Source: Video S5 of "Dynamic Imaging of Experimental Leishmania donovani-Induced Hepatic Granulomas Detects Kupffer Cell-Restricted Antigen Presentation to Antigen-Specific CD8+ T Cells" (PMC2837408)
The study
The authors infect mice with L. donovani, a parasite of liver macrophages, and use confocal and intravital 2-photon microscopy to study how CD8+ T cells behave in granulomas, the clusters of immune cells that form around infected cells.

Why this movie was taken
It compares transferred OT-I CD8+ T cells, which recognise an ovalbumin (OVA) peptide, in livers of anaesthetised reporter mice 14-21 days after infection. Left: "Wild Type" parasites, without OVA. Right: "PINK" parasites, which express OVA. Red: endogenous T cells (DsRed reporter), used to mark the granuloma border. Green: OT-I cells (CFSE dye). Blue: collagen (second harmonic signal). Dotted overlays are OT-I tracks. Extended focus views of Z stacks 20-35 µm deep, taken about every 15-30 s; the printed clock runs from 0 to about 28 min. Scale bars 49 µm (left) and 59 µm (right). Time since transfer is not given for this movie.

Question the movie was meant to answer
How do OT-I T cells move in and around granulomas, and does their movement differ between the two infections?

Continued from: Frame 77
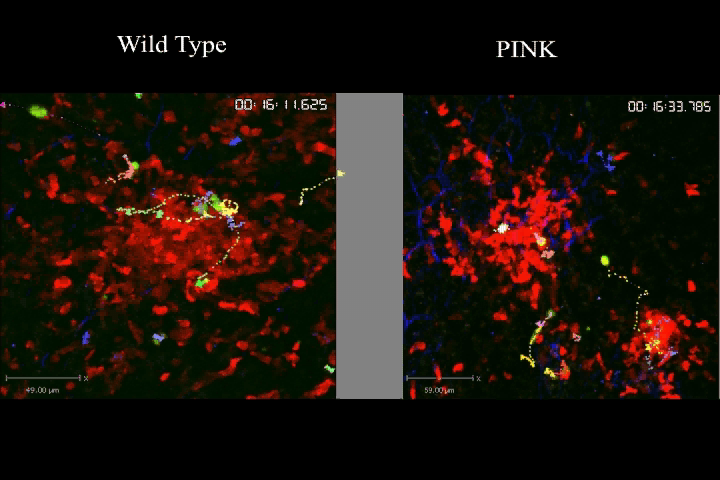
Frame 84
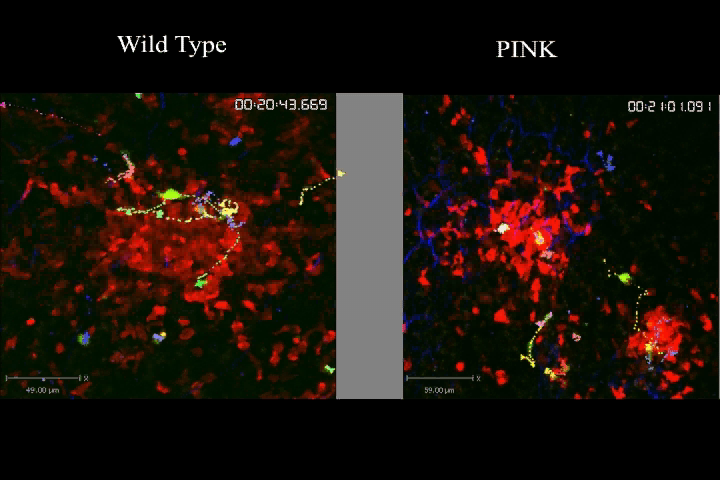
In PINK infection, the long-distance OT-I cell has begun its journey while the two cells over the main granuloma stay on their knots. The traveller slides about 12 µm in its first 1.3 minutes, turns and stretches along its path, then advances more slowly and shortens, covering roughly 24 µm in all. Slowing around the bend fits its actin front reorienting, or a route that constrains it. PINK liver therefore permits search outside while something local, perhaps OVA on infected cells, retains OT-I cells over the main granuloma. Over the smaller one, a CFSE+ cell creeps about 10 µm along its track toward the far border, so retention varies between cells or granulomas.

Without OVA, the bunched cells start to separate: the one that came from the lower border stretches out along the wild-type granuloma's upper path, mainly between about 17.5 and 19 minutes, ending some 20 µm away. The edge cell fades in place, probably with depth.

The near-stalled newcomer covers about 20 µm in 23 seconds to the edge of view, if it is one cell. A second surge after a stall fits brief adhesion followed by renewed carriage along a sinusoid.

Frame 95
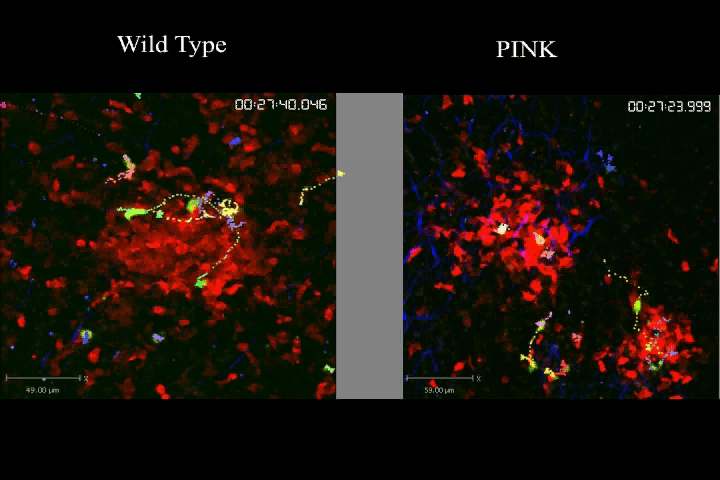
In PINK infection, the travelling OT-I cell searches in steps while its two counterparts over the main granuloma stay on their knots. The traveller crawls about 20 µm to the bend in its track by roughly 24 minutes, almost stalls for up to two minutes, then elongates and moves about 10 µm toward the smaller granuloma. Pausing just where it turns fits rebuilding the actin front, or a bend in a confining passage. It has now covered about 65 µm, but not the last 20 µm or so of its drawn track, so granuloma entry remains unproven.

Without OVA, the wild-type OT-I cell that began at the lower border first reshapes with little progress, then bends and stretches along the upper border, ending about 26-28 µm away. Its neighbour reappears and shifts several micrometres before settling. Both liver environments therefore permit stop-and-go crawling. What distinguishes PINK is the persistent holding of two cells over the main granuloma, which OVA recognition could explain but two cells cannot establish.

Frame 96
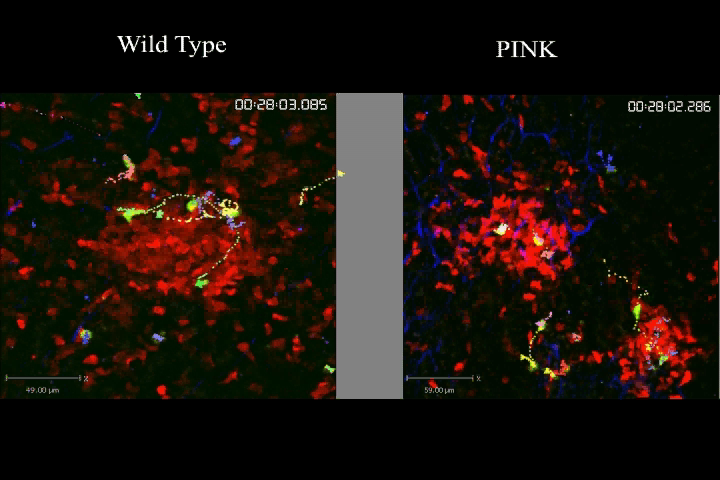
The replay closes without a clear crawling step in wild-type liver. The border OT-I cell spreads from a rod into a wedge, and its faint neighbour brightens in place as different collagen appears, which again suggests a depth change.

In PINK infection, the travelling OT-I cell tapers along its track and its body shifts roughly 4-5 µm toward the smaller granuloma. That probably reflects its front extending after the pause, so my first reading that it simply stayed put was slightly too strict. About 15 µm of drawn path still lies ahead, so its arrival inside is not shown. The two OT-I cells over the main granuloma hold their knots while DsRed+ neighbours look rearranged, partly through depth.

Across the movie, OT-I cells crawl in bouts in both livers. Persistent holding over the main PINK granuloma fits OVA recognition stabilising adhesion to antigen-bearing cells. Yet a CFSE+ cell crossed the smaller PINK granuloma's outline, so holding is not the rule for every cell, and with so few cells and unseen contacts the role of antigen remains an inference.

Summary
In these infected livers, endogenous DsRed+ T cells crowd around unlabelled, presumably parasite-bearing macrophages, and CFSE-labelled OT-I cells test what recognisable antigen adds. OT-I cells overlie the main granulomas in both infections at 0 min, so their presence alone does not require OVA.

Without OVA, they crawl in bouts, stretching forward and then shortening, as actin-driven protrusion and myosin contraction would produce. A compact cell stays put until about 8 min and then restarts. Another starts at the lower border, crosses the outer granuloma at up to about 12 µm per minute, joins two others by 18 min, passes them and leaves along the upper border from about 18.5 min. Its path totals roughly 150 µm by 28 min.

In PINK infection, two OT-I cells over the main granuloma keep their places for 28 min while changing shape among rearranging DsRed+ neighbours. Outside, one appears at 15-16 min and crawls to the smaller granuloma's edge by 27 min, and another drifts about 38 µm away from a neighbour it first overlapped. Over the smaller granuloma, two CFSE+ cells meet and part, and one then moves about 35 µm to the far border. OVA recognition may stabilise adhesion of the held cells, but macrophages, parasites and contacts are unseen.

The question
The movie answers partly. OT-I cells move by stop-and-go crawling in and around wild-type granulomas, outside PINK granulomas, and within the outline of the smaller PINK one. Over the main PINK granuloma, two cells remain within a few micrometres, as the frames at 0, about 10.5 and 28 min show. The tracked frames contrast their tight knots with long paths in wild-type liver and outside the PINK granuloma. This fits longer local retention of some cells with OVA. From other work, only a minority of antigen-specific T cells in granulomas make long contacts, probably because presented antigen is limiting (PMC4779128).

It does not prove arrest by antigen: few cells were tracked, some wild-type cells also linger, one cell crosses the smaller PINK granuloma, and projected depth leaves location and contact uncertain.

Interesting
1. Wild-type OT-I cells assemble at about 18 min and then leave in different directions. They may share a gap or a transient chemokine cue, or meet by chance. The meeting is fairly clear, its cause unknown. Comparing many tracks with simulated random walks, then blocking chemokine receptors, would test this.

2. Within one PINK liver, two cells are held over the main granuloma while another crosses the smaller one. Infected cells may differ in how much OVA they present, or the held cells may be stuck for other reasons. The difference is clear, the cause a guess. Imaging labelled parasites together with an MHC class I-OVA peptide reporter, or adding peptide during imaging, would test whether presented antigen sets who stops.

3. OT-I cells over the main PINK granuloma keep changing shape while held, suggesting active probing during adhesion. I am confident of the holding, less of the probing, since depth shifts alter outlines. Imaging calcium signals with labelled macrophages and parasites, then blocking MHC class I or LFA-1, would test whether recognition and adhesion hold them.

